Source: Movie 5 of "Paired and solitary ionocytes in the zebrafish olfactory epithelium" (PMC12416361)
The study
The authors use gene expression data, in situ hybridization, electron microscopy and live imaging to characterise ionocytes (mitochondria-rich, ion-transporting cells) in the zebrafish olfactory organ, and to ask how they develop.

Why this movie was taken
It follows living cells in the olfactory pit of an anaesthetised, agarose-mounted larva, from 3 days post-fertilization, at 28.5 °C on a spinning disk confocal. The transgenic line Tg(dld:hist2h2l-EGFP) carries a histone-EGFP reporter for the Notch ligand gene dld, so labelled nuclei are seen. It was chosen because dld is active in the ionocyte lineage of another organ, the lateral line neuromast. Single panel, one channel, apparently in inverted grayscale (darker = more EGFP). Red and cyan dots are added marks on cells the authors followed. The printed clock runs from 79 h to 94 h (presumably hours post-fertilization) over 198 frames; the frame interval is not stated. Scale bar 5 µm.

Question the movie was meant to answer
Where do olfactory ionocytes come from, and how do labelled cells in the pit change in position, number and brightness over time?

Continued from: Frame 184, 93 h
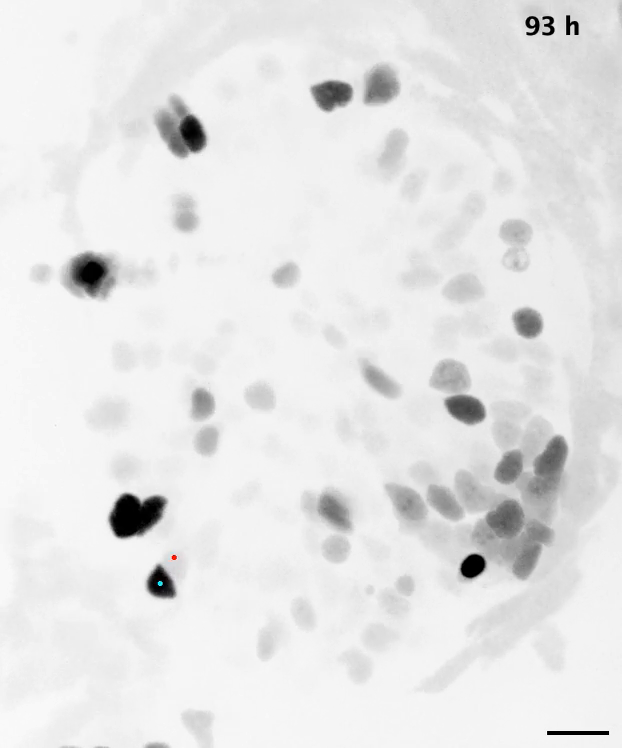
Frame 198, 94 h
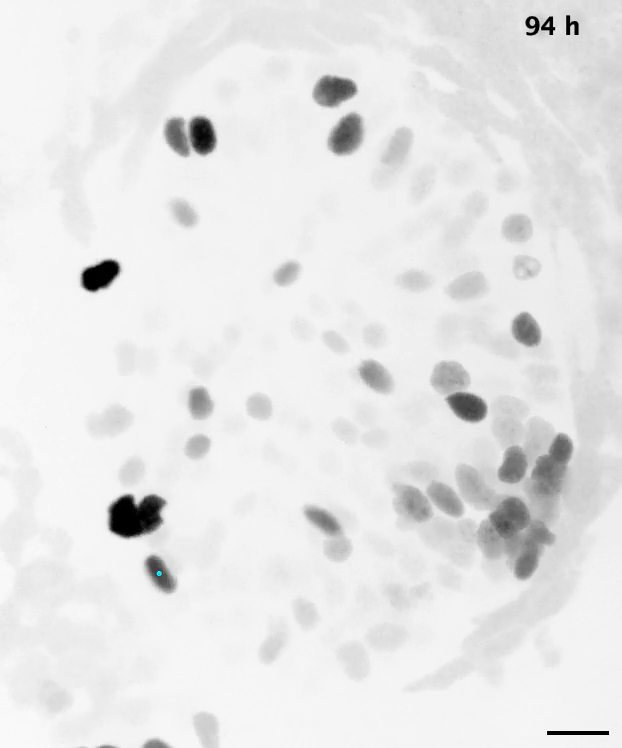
The dead cell at the edge of the dld-rich zone is now cleared. Its dense sphere persists for the first half of the interval and then vanishes quickly, leaving only a small pale body nearby, then nothing; digestion inside a neighbour or extrusion could explain this. Outside the pit, a separate cluster of dense round bodies appears briefly and fades, probably another dying cell's fragments, though drifting debris is possible.

A moderately labelled cell at the rim, beyond the other marginal pair, steadily moves about 5 µm inward, ending on the pit-interior side of its nearly stationary neighbour. Its nucleus elongates during the passage and rounds up afterward, as if squeezed. This is directed movement from the margin, but may be pair turning rather than entry.

The other pair keeps its order and shows a clear cleft. The cyan-marked nucleus narrows into a paler spindle while its partner's mark disappears, so the marked pair's final arrangement remains unresolved. In the intense pair, the slim nucleus becomes ragged; deformation or chromatin clumping are both possible.

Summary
The larval olfactory pit keeps renewing and rearranging its epithelium while its general layout holds. Most dld-reporter cells kept their places and relative levels from 79 to 94 h, as stable histone-EGFP would allow. The dld-rich zone turned over: one cell condensed its chromatin and split into two daughter nuclei at about 83 h, and several cells died and cleared, at 79, about 82 and 92–94 h, each within roughly one to one and a half hours. Motile behaviour was concentrated at the margin. One strongly labelled cell squeezed its nucleus nearly 5 µm along the rim at 80–81 h. A marginal pair turned repeatedly while staying in contact, and an intense irregular nucleus resolved into two neighbours by 87 h. The marked pair became discernible as two very faint nuclei at about 84–85 h, then turned around each other, also through depth, to the end. One of its nuclei gained reporter steadily, roughly tenfold by 93 h, while the other stayed pale; the marks probably changed cells when the two overlapped at about 87 h. Adhesion with active nuclear squeezing probably drives the turning; Notch signalling may set the unequal labelling, but was not tested here.

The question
The movie answers this partly. For behaviour the evidence is good: a pair appears together, turns without separating, and diverges into a dld-high and a dld-low cell. The authors' caption calls the marked cells ionocytes, and a marked pair in a second pit, in their companion recording, appears at about 90 h and diverges in the same way. In neuromasts the two sisters of an ionocyte pair also become dld-high and dld-low, the high one becoming the foxi3a-expressing cell (PMC11528218), so a shared programme is plausible. For origin the evidence is weak. The marked pair appeared inside the rim without a visible division or entry, so reporter onset in cells already there, arrival or a change in depth all remain possible. Labelled cells outside the pit at 83–88 h did not visibly enter. One weakly labelled cell did emerge from beneath the tissue at the rim at about 87–88 h, withdrew, returned by 90 h, brightened and moved about 5 µm inward by 94 h, but its source was unseen. Number rose locally through one division, newly detectable cells and the separation of overlapping nuclei. No marker identifies ionocytes here, and the marked pair's final order is unresolved at 94 h; the strong nucleus pales in the last hour, probably through depth.

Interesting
1. Reporter levels become unequal between partners by a steady rise in one. Besides the marked pair, the paler nucleus of a pair beside the dld-rich zone climbed from about 82 h, overtook its constant partner by 86–87 h and was nearly twice as strong by 90 h, without changing place. Lateral inhibition could explain this; that the rise is real is well supported, because other nuclei did not brighten with it, but its cause is not shown. Three-dimensional tracking with a Notch reporter and timed Notch inhibition would test it.

2. A nucleus with coarse, clumped chromatin persists from 79 to 94 h, whereas dying nuclei clear quickly. It was already clumped at the start and showed no collapse, so unusual but stable chromatin, as in some differentiated cells, is at least as likely as slow degeneration. Death dyes and correlative electron microscopy would help.

3. The rim cell that emerged at 87–88 h lies beside a long-isolated strong cell by 94 h. It could be a newly acquired partner or a recruit from the skin; confidence is low. Photoconverting skin and pit cells separately, with an ionocyte marker at the end, would reveal its origin and fate.

